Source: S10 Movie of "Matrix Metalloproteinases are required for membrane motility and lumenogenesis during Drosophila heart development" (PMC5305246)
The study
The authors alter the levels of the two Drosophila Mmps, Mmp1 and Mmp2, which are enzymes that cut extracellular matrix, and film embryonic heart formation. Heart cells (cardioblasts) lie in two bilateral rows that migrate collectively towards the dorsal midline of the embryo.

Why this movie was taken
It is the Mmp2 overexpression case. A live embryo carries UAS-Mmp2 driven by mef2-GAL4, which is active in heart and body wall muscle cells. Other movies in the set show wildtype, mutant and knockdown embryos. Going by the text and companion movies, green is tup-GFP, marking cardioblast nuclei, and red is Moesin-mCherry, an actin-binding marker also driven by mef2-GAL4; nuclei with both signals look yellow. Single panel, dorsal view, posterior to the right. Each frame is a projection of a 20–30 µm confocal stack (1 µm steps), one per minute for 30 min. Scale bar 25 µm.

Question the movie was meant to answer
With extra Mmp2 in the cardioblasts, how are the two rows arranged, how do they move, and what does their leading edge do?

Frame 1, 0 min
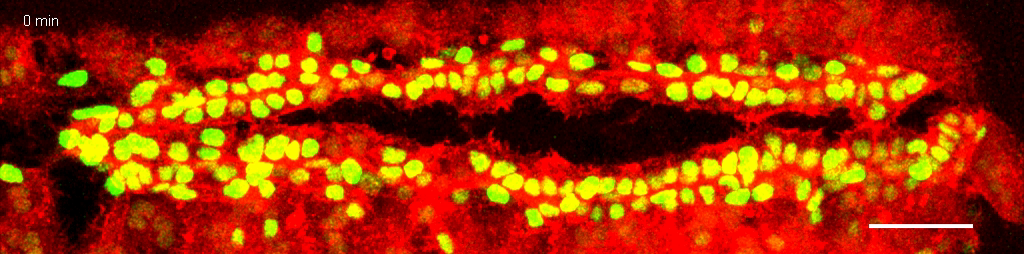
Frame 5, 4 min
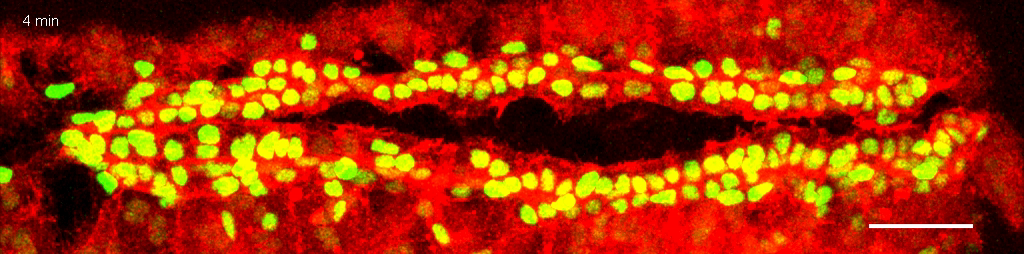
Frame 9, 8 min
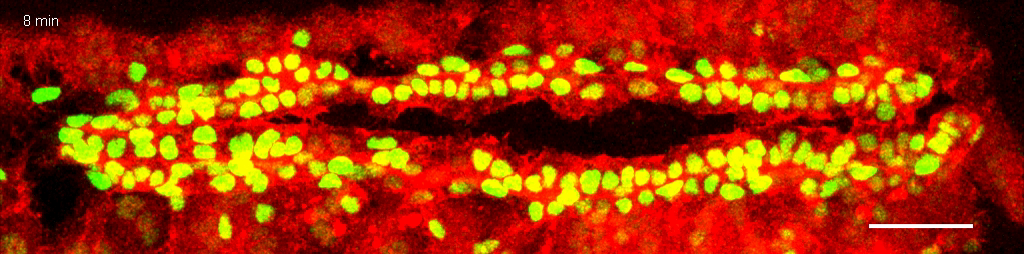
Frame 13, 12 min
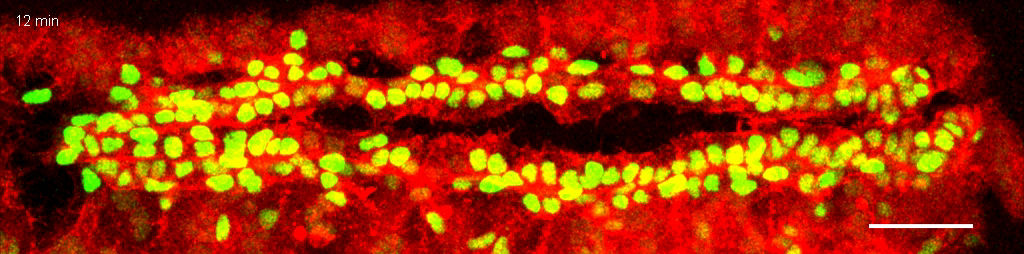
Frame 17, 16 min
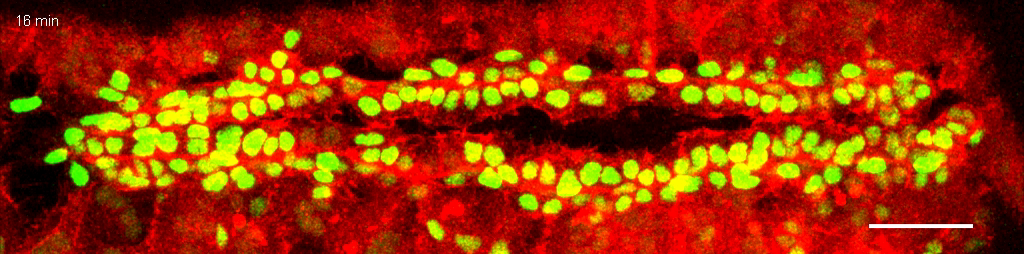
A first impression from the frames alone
Both rows thin lengthwise at pairs of dim nuclei, possibly ostial cardioblasts. Seen: the two facing-row nuclei that part from about 11 to 20 µm look dimmer than the brighter blocks on either side, at least in the first 12 min or so. The opposite row also lengthens at a stretch holding two dim nuclei, while the bright blocks beside these stretches stay packed. Known: each abdominal hemisegment has two ostial and four generic cardioblasts, and the two types carry different adhesion molecules. Inference: the rows may yield at a cell-type-specific weak point rather than at random, and excess Mmp2 could expose it. The notes treated the two stretches separately and did not link the facing-row opening to a dim pair. Dimness could also reflect depth.

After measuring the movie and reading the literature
One heart-cell pair parts; others stay packed
In one fly embryo with extra Mmp2, one of six measured intervals between dim heart-cell nuclei widened strongly, from about 12 to 20 micrometres, so the movie shows a single local parting and not a weak point shared by one cell type.

The claim that dim, possibly ostial, cells form a weak point needs three things: proof of cell type, proof that cells and not just nuclei part, and repetition. None can be obtained from this set, which has one Mmp2-overexpression movie and no type or membrane marker. The test that could be run, whether dim neighbours part more than bright ones, came out negative: 1 of 6 dim-dim intervals opened strongly, and median growth was 0.40 against 0.53 µm for 32 bright-bright intervals (p=0.92).

What is seen is still striking. In the facing row two dim nuclei stay 11–14 µm apart for 18 minutes and then separate to 19.6 µm, while the intervals on either side change by about 1 µm. Red-labelled tissue stays continuous between them. Wildtype rows lengthen as much (10–12% against 10% here), but no single interval takes more than 14% or 24% of interval growth in the two wildtype rows; here one takes 51%. The opposite row, at 12%, does not show this. So the concentration is 1 of 2 rows in one embryo.

The opposite row's dim pair widens by only 1.8 µm, about the same as two bright-bright intervals. In the other movies 0 of 13 usable dim pairs part comparably. Bright neighbours are also spread apart in the mmp1 mutant: five intervals of 5.9–8.7 µm, against a wildtype median of 4.8 µm. Breaks in the paper's own overexpression figure are edged by bright nuclei.

Some results lean the other way. The two dim pairs the first reader picked rank first and fourth of 46 in growth. Dim intervals start wider in this embryo (p=0.004), though not in wildtype (p=0.60). Two mutant dim pairs widen by about 1.9 µm. Wildtype dim pairs do alternate with about four bright nuclei, so dimness may report cell type; but D2 brightens with time, so depth may contribute.

My first alternative, that already sparse places stretch most, also failed: starting spacing does not predict growth (Spearman -0.09, p=0.54). The site of the parting is therefore unexplained.

The paper reports disjointed rows for this genotype; the figures and tables I viewed that include it do not measure spacing by cell type. The nearest opened paper describes gaps or single-file stretches with denser spacing elsewhere in laminin mutants. What is left as new is the time course of one parting, which needs more embryos and cell-type markers.

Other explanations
1. Ostial cell-type weak point (first reader), about 18%. For: wildtype has dim pairs alternating with about four bright nuclei, so dim tup-GFP may report ostial identity (inference); D1–D2 and Lf–Lg rank first and fourth of 46 in growth; dim intervals start wider. Against: 1 of 6 strongly opens, class growth p=0.92, 0 of 13 pairs in other movies.

2. A cardioblast missing or displaced at this site, about 12%. For: spacing already 11.5 µm at frame 1. Against: no nucleus or outline seen, but a tup-negative cell cannot be excluded.

3. Nuclei moving apart inside cells that keep contact, about 7%. For: the red band is unbroken at six times. Untested without a membrane marker.

4. Depth or display artefact, about 3%. It may explain part of the dimness (D2 brightens from 132 to 206) but not 8 µm of motion against 0.37 µm noise.

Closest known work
Nearest: PMC4068974 (opened). LanB1 LN-domain mutants have "occasional gaps or single-rowed stretches" of cardiomyocytes "accompanied by denser spacing of cells in the remainder of the dorsal vessel". Same sparse-plus-packed pattern after a matrix defect; differs in gene and method (Mef2 stain), with no ostial link in the passages read. Left as new here: the time course of one parting in an Mmp2-overexpressing embryo.

PMC5305246 (source, opened): disjointed rows in this genotype; no spacing or cell type.

PMC11947472 (opened): 4-2 Tin/Svp pattern, Fas3 in Tin and Ten-m in Svp cells, for matching across the midline, not parting along a row.

PMC7259718 (opened): CAP mutants with misalignment and gain or loss of cardioblasts, with Doc staining of ostial cells; one RNAi hemisegment disrupted by loss of two cardioblasts.

PMC6033539 (opened for keywords): nothing useful on tup or gaps.

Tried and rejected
Class growth test: negative in the overexpression embryo (p=0.92; with U6/U7 added as a dim pair p=0.67) and in wildtype (7 vs 22 intervals, p=0.35, dim median slightly higher, 0.66 vs 0.36 µm). Sparse-places-stretch-most: rejected. Hidden nucleus between D1 and D2: none seen. Wildtype L14–L15 track jumped to an outer nucleus (+3.7 µm); re-reading gave 5.9 to 6.1 µm. Several automatic mmp1/mmp2 tracks jumped; end-point re-reading of four pairs gave 8.7 to 4.5 (discarded, its tracked start was 5.5), 5.9 to 7.8, 7.4 to 7.0 and 7.9 to 9.8 µm. The earlier count of seven mmp1 bright spacings is corrected to five; two involved a dimmer nucleus. A check failed with a script error. A check did not find the original heart-cell matching paper.

